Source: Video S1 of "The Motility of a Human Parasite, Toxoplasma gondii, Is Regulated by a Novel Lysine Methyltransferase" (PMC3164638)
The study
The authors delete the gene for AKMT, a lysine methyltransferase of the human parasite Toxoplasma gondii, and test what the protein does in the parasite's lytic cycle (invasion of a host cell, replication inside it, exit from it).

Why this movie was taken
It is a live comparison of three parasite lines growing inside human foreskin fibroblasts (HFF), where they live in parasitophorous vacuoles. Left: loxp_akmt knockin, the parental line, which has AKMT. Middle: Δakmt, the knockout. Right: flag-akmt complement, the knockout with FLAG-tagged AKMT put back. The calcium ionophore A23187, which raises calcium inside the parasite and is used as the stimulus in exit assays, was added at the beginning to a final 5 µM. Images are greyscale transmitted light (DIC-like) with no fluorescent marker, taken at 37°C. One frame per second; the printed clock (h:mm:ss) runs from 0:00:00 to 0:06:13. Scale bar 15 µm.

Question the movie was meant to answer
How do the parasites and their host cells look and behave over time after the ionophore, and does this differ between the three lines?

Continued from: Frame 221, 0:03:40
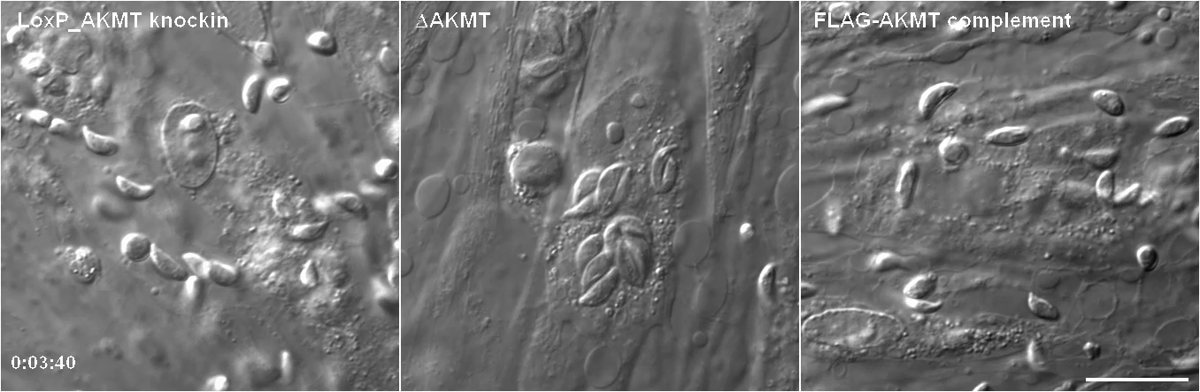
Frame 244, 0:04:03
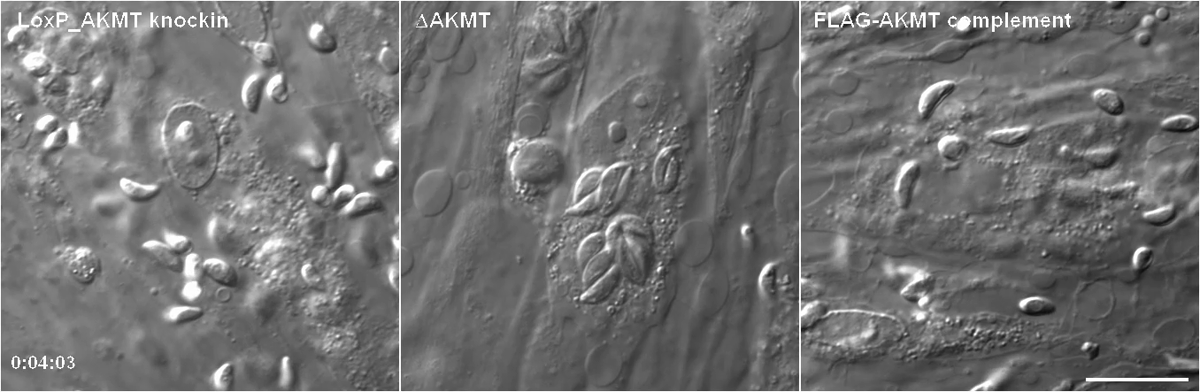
The AKMT-bearing parasites are still motile four minutes into the ionophore, but their contacts are brief and mostly dissolve into pivoting. The parental line of parasites near the vacuole remnants breaks up by 3:48, re-forms as splayed cells by 3:52 and radiates around a round, probably upright, parasite by 3:59. A crescent that had rested among the remnants shifts toward this group by 3:55 and is lost from its old site by 3:59. In the former hub, a crescent curls beneath an oval, swings free by 3:52 and moves a few micrometres away, while the oval barely stirs. A clear ring about 2 µm wide remains beside it, perhaps a shed or host-derived vesicle. Near the farther vacuole, the aligned parasites turn round, consistent with tipping upright.

In the complement, one crescent leaves the plane or field by 3:48 and an oval pivots by 3:55; several central cells stay idle, so restored motility remains episodic.

Knockout petals keep their places for another 23 seconds, despite continued ionophore exposure.

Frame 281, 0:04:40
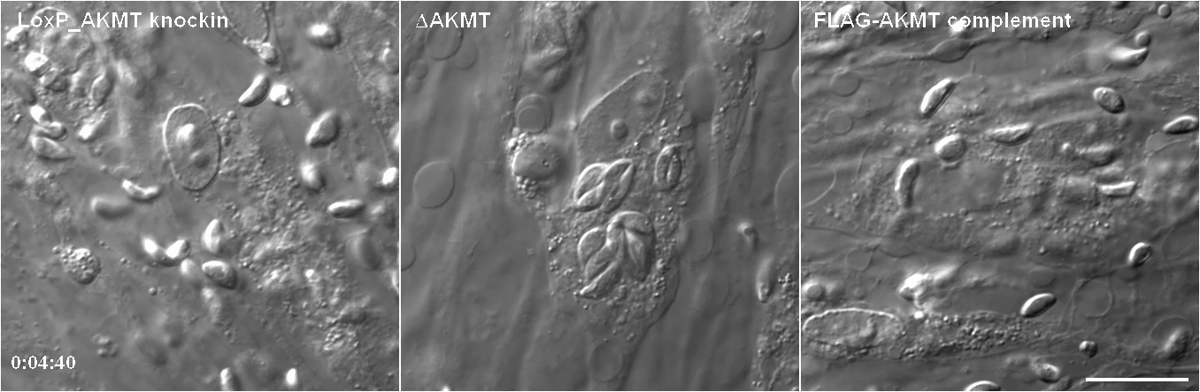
The AKMT-bearing parasites are now showing how they lose their hold: they tip up on one end, then drop out of view. A parental parasite at the edge of the former hub lies flat until 4:09, shortens to a teardrop by 4:15, is a round, end-on cell by 4:22 and blurs away after 4:28. Lift-off from a basal attachment would fit, as would upright twirling, though rotation is not resolved. Its neighbours line up by 4:09, regroup and separate by 4:34, while the oval among them never stirs. Near the vacuole remnants, a blurred parasite settles as a teardrop by 4:15, tilts slowly, then within one second at 4:37 stands round and is tipping back a second later. The clear ring is gone by 4:15.

In the complement, the oval beside the lower host cell's granular cytoplasm rocks back and forth without travelling, and most central cells stay idle.

Knockout petals are unchanged after another 37 seconds within the granular but still outlined host cell, well beyond the time when parental parasites had dispersed. Smooth, bleb-like discs around that cell continue to enlarge.

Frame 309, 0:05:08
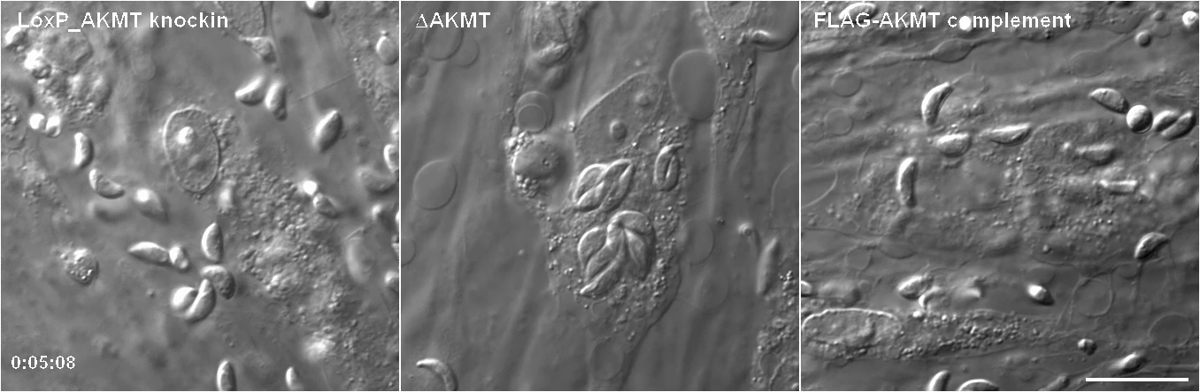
Host injury is still progressing around the knockout, while the AKMT-bearing parasites move on elsewhere. A smooth bulge beside the fibroblast nucleus, faint at 4:40, is clear by 4:49 and reaches roughly 7 by 10 µm by 5:08, joining discs that had been growing there for over two minutes. They are probably membrane blebs, from parasite-driven lysis, calcium-weakened cortical actin or both. The petals inside do not move, so host injury alone does not release them. Parasite-sized crescents arrive at two field edges by 4:59; they came from elsewhere, and drift or knockout movement remains possible.

In the parental hub, the long-idle oval finally bends and turns between 4:59 and 5:08 as a slender parasite crosses it, so it had paused rather than died. Two neighbours then curl together. Brief refocusing exposes other parasites at a different depth, not new arrivals.

In the complement, a blurred parasite settles beside an oval by 4:49, swings upright and joins a chain that includes a round, probably end-on, cell by 5:08. One central parasite curves into a crescent; most of its neighbours stay idle.

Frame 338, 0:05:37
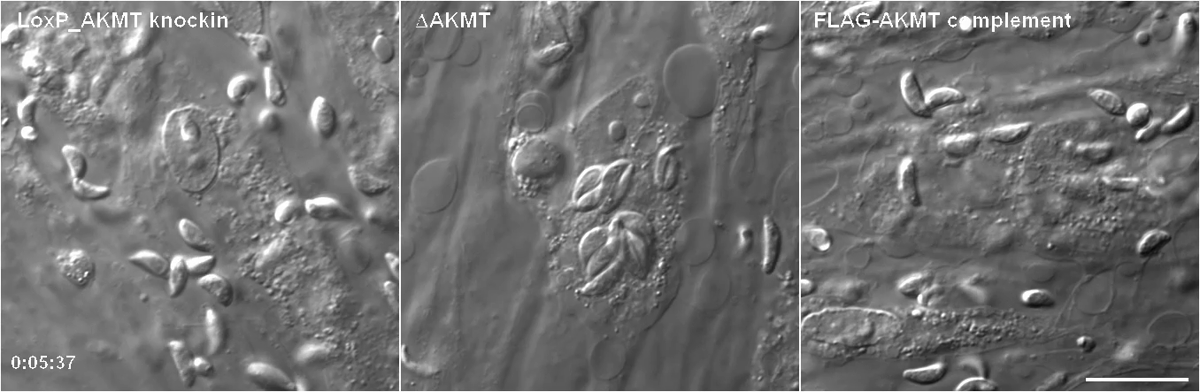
The AKMT-bearing parasites still convert their calcium response into brief, directional runs more than five minutes into the ionophore. A blurred parental parasite slides about 10 µm along the edge of a host nucleus between 5:08 and 5:22, within the gliding range, then reaches two resting parasites by 5:24 and tips upright against them. In the former hub, the curled pair straightens by 5:13, and one member pulls away by 5:27. The upright-lying oval holds still until then, swings nearly sideways across its neighbours by 5:32, while the adjacent crescent hardly moves. Near the vacuole remnants, one round parasite tips into a full-length teardrop, again supporting the end-on reading.

In the complement, a full-length parasite arrives by 5:32 and folds against a resting crescent by 5:37; most central cells stay idle.

The knockout petals remain ordered. Outside them, one stray crescent shifts about 7 µm along its length between 5:06 and 5:16, then slips partly back, while another reorients abruptly near 5:12. Flow around loosely held cells could do this, as could residual motility, which a minority of Δakmt parasites retain in other work (PMC9436145). Only the rosettes' failure to exit is secure.

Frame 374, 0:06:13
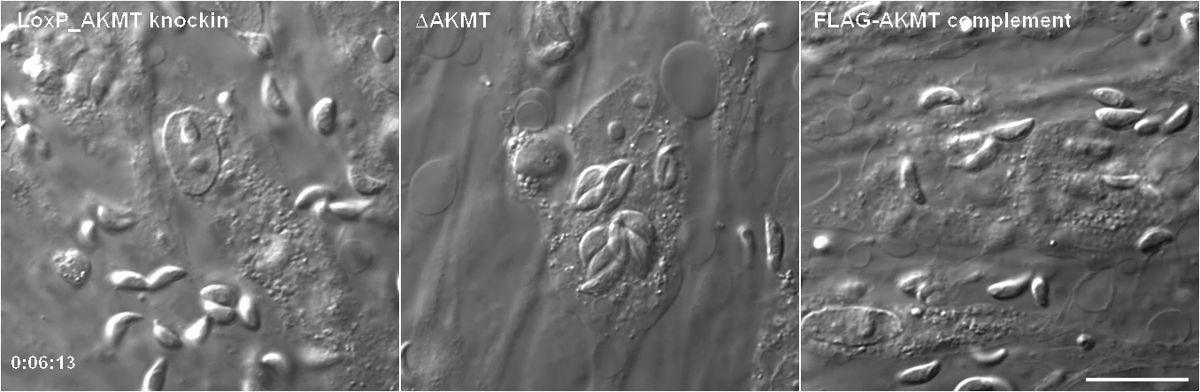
The AKMT-bearing parasites remain motile at six minutes, still alternating rest with short runs. In the parental hub, two parasites join end to end by 5:49 and hold that line while neighbours tip away and others gather below. In the complement, the folded parasite leaves the resting crescent by 5:49, crosses another and settles beside the central ovals by 6:13. A round cell nearby lengthens into an oval, again favouring end-on orientation over swelling.

Knockout petals keep their arrangement to the end, inside a granular, blebbed host cell. Nearby strays only tip, and one at the field's edge blurs away, so weak or passive movement outside the rosettes stays open.

Parasites without AKMT thus replicate and probably still injure their host, but fail to exit; FLAG-AKMT restores exit, so the loss of AKMT itself is the likely cause. Other work finds that AKMT leaves the apical complex when calcium rises, and that AKMT loss spares microneme secretion while blocking motility and the basal flow of actin filaments (PMC6372287, PMC9436145). Its methylation of unidentified targets probably helps switch on motility. Whether these knockout parasites secreted PLP1 is not measured here.

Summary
Toxoplasma tachyzoites divide inside a vacuole as joined rosettes. In other work, rising parasite calcium triggers microneme secretion, including PLP1, and actin–myosin gliding, which together free the parasites. All three lines held rosettes at 0:00, so the knockout had already invaded and divided. The complemented rosette broke up between about 0:25 and 0:39. A parental rosette loosened from 0:49, and a second cluster dispersed from 1:17 to 1:22; a variable lag followed by rapid release suggests a threshold in each vacuole. Freed parasites then alternated rest, pivoting and runs near 1 µm/s until 6:13, with neighbours acting independently. The knockout's host cell changed on a similar schedule: from about 1:00 it became granular, shifted, and its parasites stood out more sharply, which focus does not explain; blebs enlarged around it from about 2:10. The rosettes were carried passively by up to 2 µm but never dispersed. The block therefore probably lies after host lysis begins, at motility. AKMT probably helps convert the calcium signal into motility; its relevant targets are unknown here.

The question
The movie answers the comparison clearly for these fields. Between 0:00 and 1:33 both AKMT-bearing lines go from packed rosettes to dispersed, motile parasites, while knockout rosettes stay grouped through 2:24, 4:03 and 6:13. FLAG-AKMT restores exit, linking the defect to AKMT loss. Host cells in all three cultures become granular, with nuclear outlines persisting, so host injury does not separate the lines; parasite movement does.

The mechanism is only partly answered. Each line is one field, without an untreated control. Stray parasites in the knockout, one shifting about 7 µm in 10 seconds, leave weak motility or exit elsewhere possible, and six minutes cannot exclude a longer delay. Secretion and membrane integrity were not measured, and replication rate cannot be judged.

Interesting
1. Between 1:00 and 1:20 knockout petals gain about a fifth in contrast and host granules about 40%, while a neighbouring fibroblast is unchanged. The vacuole and host membranes are probably leaking, so lytic secretion seems to survive without AKMT. Confidence is moderate: other work reports host lysis by ionophore-treated Δakmt parasites (PMC9436145) and intact microneme secretion (PMC6372287), but the ionophore's direct effects on the host also remain possible. Test with a membrane-impermeant nuclear dye, vacuole-targeted and host cytosolic fluorescent proteins, a PLP1 knockout and uninfected cells.

2. Freed parasites sharing one stimulus switch independently between rest and motion; a parental oval idle until about 4:59 then turns. Local adhesion or motor state may gate motility after calcium rises. The asynchrony is fairly certain, its cause is not. Test by imaging a calcium sensor alongside motility on defined substrates.

3. Knockout petals stay ordered even inside an injured host that displaces them. Residual basal connections or a vacuole matrix may hold immotile parasites together. Confidence is high for the persistence here, low for the cause. Test by gently lysing the host and vacuole membranes, applying flow, and labelling basal connections.

